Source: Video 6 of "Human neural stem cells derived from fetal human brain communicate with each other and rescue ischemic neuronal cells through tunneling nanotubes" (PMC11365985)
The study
The authors grow non-immortalized human neural stem cells (hNSCs) from fetal brain tissue and ask whether the cells communicate through tunneling nanotubes, which are long, thin, F-actin-containing membrane bridges between distant cells, and whether this matters when the cells are placed with oxygen- and glucose-deprived neuronal cells.

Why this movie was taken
It is one of three movies (Videos 5-7) cited for live imaging of mitochondria in hNSCs alone, untreated, seeded at low density as single cells on Cultrex-coated glass. Red is a MitoTracker dye whose uptake depends on mitochondrial membrane potential; the figure legend says Deep Red, but the live-imaging methods list Green FM or Red CMXRos, so the exact dye is unsure. Single panel, time-lapse fluorescence at 37 °C. The printed clock runs from 00:00 to 29:45, most likely min:s, about 15 s per frame; the methods state 5-7 s, so the interval is not certain. No scale is given.

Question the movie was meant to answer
Where is the mitochondrial signal in these cells and their protrusions, and how do both change over time?

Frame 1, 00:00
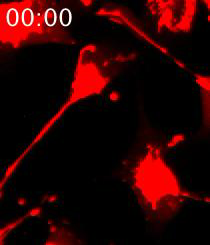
These human neural stem cells keep their mitochondria polarized: the respiratory chain pumps protons across the inner membrane, and the resulting potential draws MitoTracker in. In cells like these, kinesin and dynein generally carry mitochondria along microtubules into protrusions, where they supply ATP and buffer calcium. Tunneling nanotubes are thinner, F-actin-containing bridges that in other cells can pass mitochondria to a neighbour. The movie asks where mitochondria sit in these untreated cells, and whether they and the protrusions move.

At the start, most mitochondria are gathered in the cell bodies, where the signal is saturated and hides single organelles. The upper cell sends out a long, tapering process filled with signal, probably a microtubule-bearing neurite-like extension; its other side carries a short hooked arm and fainter mitochondria in a thin lamella. The right-hand cell extends a second long process past it to a spread tip. The compact lower cell has ragged projections, a fine process with separate swellings, and a faint broad arm reaching toward the upper cell.

The paired phase-contrast view of this field (Video 5) shows thin threads spanning the space between the upper and lower cells. The round labelled body near the upper soma sits on one of them, so it is unlikely to be a shed fragment. Without an actin or membrane-continuity marker, no thread can yet be called a nanotube, and one frame cannot show transport.

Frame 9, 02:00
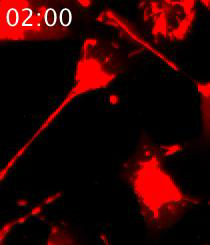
The upper and lower cells stay polarized but begin to move apart: their centres separate by about a quarter of a soma width in two minutes. As the lower cell pulls down, its faint broad arm toward the upper cell withdraws from its far end, and in the paired phase-contrast view (Video 5) only a thin thread remains in its place. In other cells, nanotubes can form this way, by cell dislodgement (PMC13237313), but nothing here identifies this thread as one.

In the lower-left process, the signal breaks into a row of spaced swellings and now reaches farther outward. A body that lay apart now lines up with it, and phase contrast shows that this process continues as a thread to the lower cell, so the row lies in one tube. The pattern fits motor-driven transport along microtubules, although changes in focus could contribute.

In the process running to the right-hand soma, labelled swellings shift and the stretch beside the soma is nearly empty. Phase contrast shows this stretch still continuous, so the process has lost mitochondria locally rather than broken.

Faint mitochondria in the upper cell's lamella separate and reorient within 15 s. The elongated body above the lower cell opens into a fork, so it probably holds at least two mitochondria. The round body barely moves.

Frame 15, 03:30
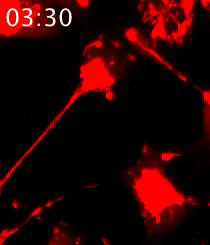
The process from the right-hand soma loses its hold at the far end and retracts. Its signal behind the tip dims while the tip stays spread and anchored, then within the last 15 s the end jumps toward its soma and rounds into a bulb. Such speed suggests adhesion failure and release of stored tension, probably actomyosin-driven, rather than gradual microtubule disassembly. A faint thread still leads to the soma, supporting the earlier view that this stretch was depleted, not severed.

In the lower-left process, a slender mitochondrion separates from the row's outer end and moves outward, quickly before 02:45 and then slowly. It probably runs on a track inside an unlabelled extension. It heads toward the lower cell but does not reach it, so there is no transfer.

In the upper cell, the mitochondrial link to the hooked cluster thins and disappears, leaving polarized organelles isolated in the lamella. The round body now touches the soma's signal, but contact alone cannot show fusion or uptake.

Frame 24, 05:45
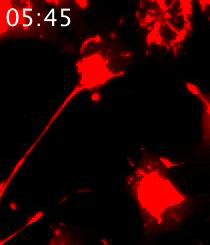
The right-hand cell pulls its freed process most of the way back by 04:15, then nearly stalls, leaving a short stub. Fast recoil followed by slow settling fits released tension, probably from actomyosin and stretched membrane, that runs out. The bulb and shaft first thicken, then the stub slims while staying bright, so its polarized mitochondria are reeled in with it.

As the tip leaves, the upper cell's mitochondria enter a new spike from the soma's lower right corner. It lengthens mainly after 04:30, either as a new protrusion or as organelles filling an existing unlabelled one. The round body separates from that soma and slides beneath it, to where one of the threads toward the lower cell leaves the soma, so their contact was not lasting uptake.

In the lower cell, the fine right-hand process empties of signal between about 03:30 and 05:00. By 05:45 a small mitochondrion begins to leave this soma's upper-left edge, where the same thread to the upper cell inserts.

In the lower-left process, a second slender mitochondrion detaches, moves outward until about 05:00, then backs up. The first has also reversed slightly, while the swellings behind merge into one elongated cluster. Such reversals suit opposing kinesin and dynein along the shared thread, and nothing is delivered to the lower cell.

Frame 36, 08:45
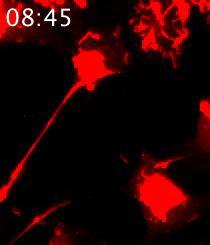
The lower cell sends a mitochondrion out onto one of the threads that link it to the upper cell. By 06:15 the organelle stands clear of the soma, and by 08:45 it has become an elongated body aligned with the thread seen in the paired phase-contrast view (Video 5). Motor-driven export is the likely cause, although which cell owns the thread, and whether it is open at either end, is unknown.

The right-hand cell finishes drawing in its freed process. The stub's retreat resumes slowly, slims through 07:15, and by 08:15 leaves only a rounded, polarized lump against the soma. The earlier near-stall was therefore a pause; slow cortical contraction or membrane uptake could be pulling in the remainder.

Mitochondria in the lower-left process rejoin. The outer ones shuttle with little net gain until 07:45, then move back within a minute as the compact cluster stretches toward them, forming an almost continuous thread by 08:45. Dynein-led return with end-to-end alignment, or fusion, could explain this; nothing crosses to the lower cell.

The round body rejoins the upper soma between 06:15 and 06:45, at the base of the linking thread, and stays there as the soma shifts upward. It has probably moved from the thread into that soma's own outline, but this does not show uptake from another cell. In the upper-right cell, a tubular mitochondrion reaches farther into the periphery.

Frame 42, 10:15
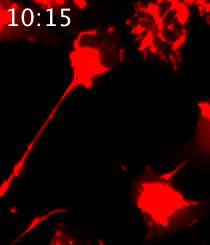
The lower cell slips downward by about a seventh of its soma width between 09:00 and 09:30, far faster than its steady drift, while the upper cell edges up and left. The sudden step suggests released adhesion and stored tension; the threads between the two cells stay intact in the paired phase-contrast view (Video 5), so no bridge snapped. Along the lower cell's upper-left edge, loose organelles become short fingers by 09:30, then join the soma's signal, and from 09:45 a polarized spike grows from its right corner. Dynein-led gathering and kinesin-led export could contribute.

Two bodies move down with this soma. The mitochondrion to its upper left lies on the thread leading to the upper cell, while the forked body lies in another thin extension that runs toward the right-hand cell. Both therefore follow the lower cell because their threads insert there. The forked body also pivots and nears the soma, without merging.

The upper cell's long process straightens near the soma, suggesting it is under tension. Its spike shortens, its hooked mitochondria reconnect with the soma's signal by about 09:15, and the round body's contact broadens, though fusion remains unproven.

In the lower-left process, the outer mitochondrial tip withdraws until 09:30, then re-extends along a bent path. Delivery to another cell is still not seen.

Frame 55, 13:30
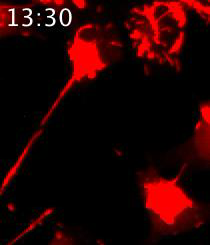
The upper cell's long process loses continuity in its mitochondrial signal. Its chain thins and evens out through 12:00, then a narrow gap opens midway by 12:30 and persists. Neither side recoils as the right-hand cell's freed process did, and the paired phase-contrast view (Video 5) shows the process continuous, with a dense, unlabelled swelling lying in the gap. The tube is therefore intact; other cytoplasmic cargo may be separating the mitochondria, or they may be sliding apart or dividing. In the lamella, a mitochondrion bends and swings to lie nearly perpendicular to its former direction by 11:15, perhaps by switching tracks.

The lower cell's right-hand spike withdraws by 10:45. Its forked neighbour joins the soma's signal by about 11:15, then slims into a spike along the extension toward the right-hand cell. The isolated mitochondrion moves away from this soma along the thread toward the upper cell, mostly between 11:15 and 12:00, while the soma shifts right.

In the lower-left process, the outer mitochondrial tip retreats mainly between 11:15 and 12:00, leaving a straight, blunt-ended rod. In phase contrast, the thread joining this process to the lower cell parts at about 11:45 to 12:00, so loss of the bridge and its tension probably contributes to the retreat. Nothing had been delivered across it.

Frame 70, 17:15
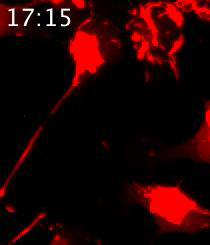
The lower cell reorganizes along a new axis. Its soma flattens and lengthens from 14:00, mitochondria extend from its right corner, and fainter ones project from its upper-left edge from 14:45. Meanwhile its upper spike thins and shortens to a stub. In the paired phase-contrast view (Video 5) the thread toward the right-hand cell is still there, so mitochondria withdraw from it into the soma while the extension persists. This pattern suggests cytoskeletal repolarization, with organelles removed from one extension and sent into others.

The right-hand cell spreads a faint lamella into the space between the upper and lower cells, away from the path of its former process. A small mitochondrion enters it, moves outward fastest between 15:30 and 16:30, then stalls, consistent with kinesin-driven transport. It reaches no other cell. The isolated mitochondrion, which came out of the lower cell's edge, keeps moving along the thread toward the upper cell's thin lamella.

In the upper cell's long process, the gap widens, mostly after 15:30, because the soma-side mitochondria retreat toward a thickening base while the outer segment's facing end barely moves. The dense swelling remains in the continuous process between them, so this is mitochondrial separation within a persisting tube, not severing. The lower-left rod retreats slightly.

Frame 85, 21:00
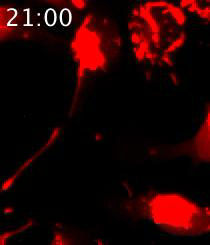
The upper cell's long process swings sideways as one unit. From about 18:30 the soma-side segment tilts toward vertical, and the outer segment's facing end follows it; the gap persists without recoil, as expected for one tube. The nearly straight process now bows toward the lower cell's side. In the paired phase-contrast view (Video 5), a thin membrane web joins the bend to the thread coming from the lower cell, so a sideways pull is the likelier cause, though slack could contribute. The outer mitochondria thin in the middle and swell at both ends, perhaps redistributing or starting to divide.

The lower cell stays repolarized. Its upper stub disappears by 19:45 and its right-hand extension shrinks, but the soma remains about one and a half times longer than high, and a faint lamella spreads from its left side. A slender mitochondrion separates from its upper-left edge by 19:00 and lies on the same thread that the isolated mitochondrion took; it bends by 21:00.

In the upper-right cell, a peripheral mitochondrion separates from the network by sliding or fission. The right-hand cell's exported mitochondrion stays stalled, and the lower-left rod keeps retreating. Transfer between cells is still not seen.

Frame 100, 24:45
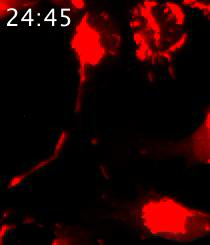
The upper cell's long process kinks sharply within its outer mitochondrial segment. A bend appears by 21:30 and tightens into an elbow by 23:30, while the soma-side segment turns almost upright. The facing ends swing the same way by similar amounts as the gap widens modestly. The paired phase-contrast view (Video 5) places the elbow at the corner of a triangular web stretched between this process and the thread from the lower cell, so tension across the web probably makes it. The outer end of the mitochondrial chain also moves inward.

The slender mitochondrion straightens and moves outward along that thread until about 23:30, then slows. The lower soma shifts about a quarter of its width to the left, toward the organelle, so soma displacement cannot explain the separation; kinesin-led transport is likely. It nears the isolated mitochondrion without joining it. Both now lie where the thread broadens into the web, but whether they have crossed into another cell's cytoplasm cannot be seen.

The right-hand cell's exported mitochondrion breaks its stall between 23:30 and 24:00 and advances outward. The lower-left rod collapses to a short stub, with small bodies now beyond it, of unresolved origin. Curved mitochondria become clearer in the upper cell's lamella.

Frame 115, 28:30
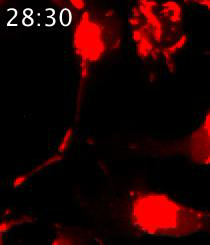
The upper cell's outer mitochondrial segment stays bent at its elbow and thins there. From 27:45 the signal at the bend dips and two slightly offset pieces become apparent, but it never empties as the older gap does and is about as bright as when the elbow formed. Two abutting mitochondria sliding, or a thin link in one of them, fits better than completed fission. Meanwhile the soma-side segment stretches outward as it fades toward its tip, so the older gap narrows to about half. This fits mitochondria moving within one continuous process, though fusion is not seen.

The right-hand cell's exported mitochondrion changes little until 27:15, advances between 27:15 and 28:00, then slows again. This is consistent with intermittent kinesin engagement, although the organelle is faint.

The lower cell spreads a broad, faint lamella to its left and its soma follows by about a quarter of its width, so the earlier repolarization has become migration. A small labelled body appears at its leading corner by 27:30. The slender mitochondrion on the thread dims, from defocus or lost potential. The lower-left stub links with bodies beyond it by 27:15, and a peripheral mitochondrion in the upper-right cell reconnects with its network, showing both separations were reversible. Transfer between cells is still not seen.

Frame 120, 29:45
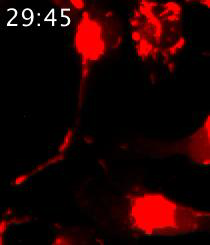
The system changes little at the end, and the two mitochondria on the thread between the lower and upper cells remain beside the upper cell's process without joining its mitochondria. The right-hand cell's exported mitochondrion has crept slightly outward since 28:30; its position at 29:45 is farther out still, but that step rests on one frame and is no larger than single-frame flickers seen earlier, so it does not establish a third stop and start.

In the upper cell's process, the signal at the elbow brightens again, so lasting fission looks less likely than adjacent mitochondria sliding or a thin link fading. The faint soma-side signal reaches close to the outer segment, narrowing the older gap, which stays dark; the process itself is continuous.

The lower soma shifts slightly left behind its spreading lamella, and the small body at its corner joins its signal by 29:15. The slender mitochondrion stays visible and varies in brightness, so its dimming was probably defocus rather than lost potential. In the upper-right cell, peripheral mitochondria shorten and separate again.

The movie ends with polarized mitochondria inside long processes, lamellae and at least one thread linking two cells, but transfer into another cell's cytoplasm is not shown.

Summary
These neural stem cells keep most of their polarized mitochondria around the nucleus and send some into processes, lamellae and thin threads between cells, probably by kinesin and dynein on microtubules, which were not imaged. The cells also migrate. The upper soma advances by about one soma width, and its distance from the lower soma grows by more than half by 24:00. The right-hand cell's process becomes depleted of mitochondria beside its soma by 02:00, detaches and snaps back near 03:30, and is almost fully reeled in by 08:15. The same cell spreads a lamella in a different direction, and a mitochondrion advances through it from 15:30 with a long pause. In the upper cell's long process, the mitochondrial chain separates near 12:30 although the paired phase-contrast view (Video 5) shows the process unbroken. The process then swings from 18:30 and forms an elbow by 23:30. The lower cell lengthens from 14:00, spreads a lamella to its left and follows it from about 22:00. Signal persists in every soma, so the cells show no gross loss of membrane potential, although saturation would hide moderate changes there.

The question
The movie answers this partly. Mitochondrial signal is densest in somata and also lies in long processes, short spikes and lamellae, as chains or isolated organelles (00:00, 05:45, 13:30). Read with the phase-contrast view, some isolated organelles lie on threads spanning two cells: one leaves the lower cell's edge from 05:45 and travels toward the upper cell, and a second follows from 19:00. Signal changes within minutes: organelles shuttle in the lower-left process (02:00 to 13:30), a gap opens in the upper process (12:30) and narrows late (29:45), and mitochondria withdraw from the lower cell's upper spike (14:45 to 19:45) while its thread persists. Protrusions also retract (03:30 to 08:15), part (about 11:45 to 12:00) and bend (21:00 to 24:45). Labelled tips are therefore not always true ends. Without actin or tubulin markers or a test of open-endedness, no thread can be identified as a nanotube, and transfer into another cell's cytoplasm is not shown.

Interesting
1. The right-hand process loses mitochondria beside its soma before it detaches, while phase contrast shows it still continuous. Local ATP shortage might weaken adhesion, or stretching might displace the organelles. The order is clear, but causation is a guess from one event. Imaging an ATP sensor with paxillin, or anchoring mitochondria in processes with syntaphilin, would test it.

2. Two mitochondria leave the lower cell's edge along the same thread and end beside the upper cell's process, where the thread broadens into a web whose corner is the elbow (05:45 to 29:45). Their path is clear; whether the thread is open, or simply one cell's extension lying over the other, is not. This is the movie's best candidate for intercellular transport. Differently coloured membrane and mitochondrial labels in the two cells would test it, and laser cutting the web would test whether its tension bends the process.

3. The gap in the upper process opens around a dense, unlabelled swelling inside a continuous tube (12:30 to 17:15). Other cargo might displace mitochondria, or the swelling might fill a space that they had left. The coincidence is clear, the cause is a guess. Labelling lysosomes or ER with mitochondria, alongside matrix photoactivation, would separate displacement from fission.

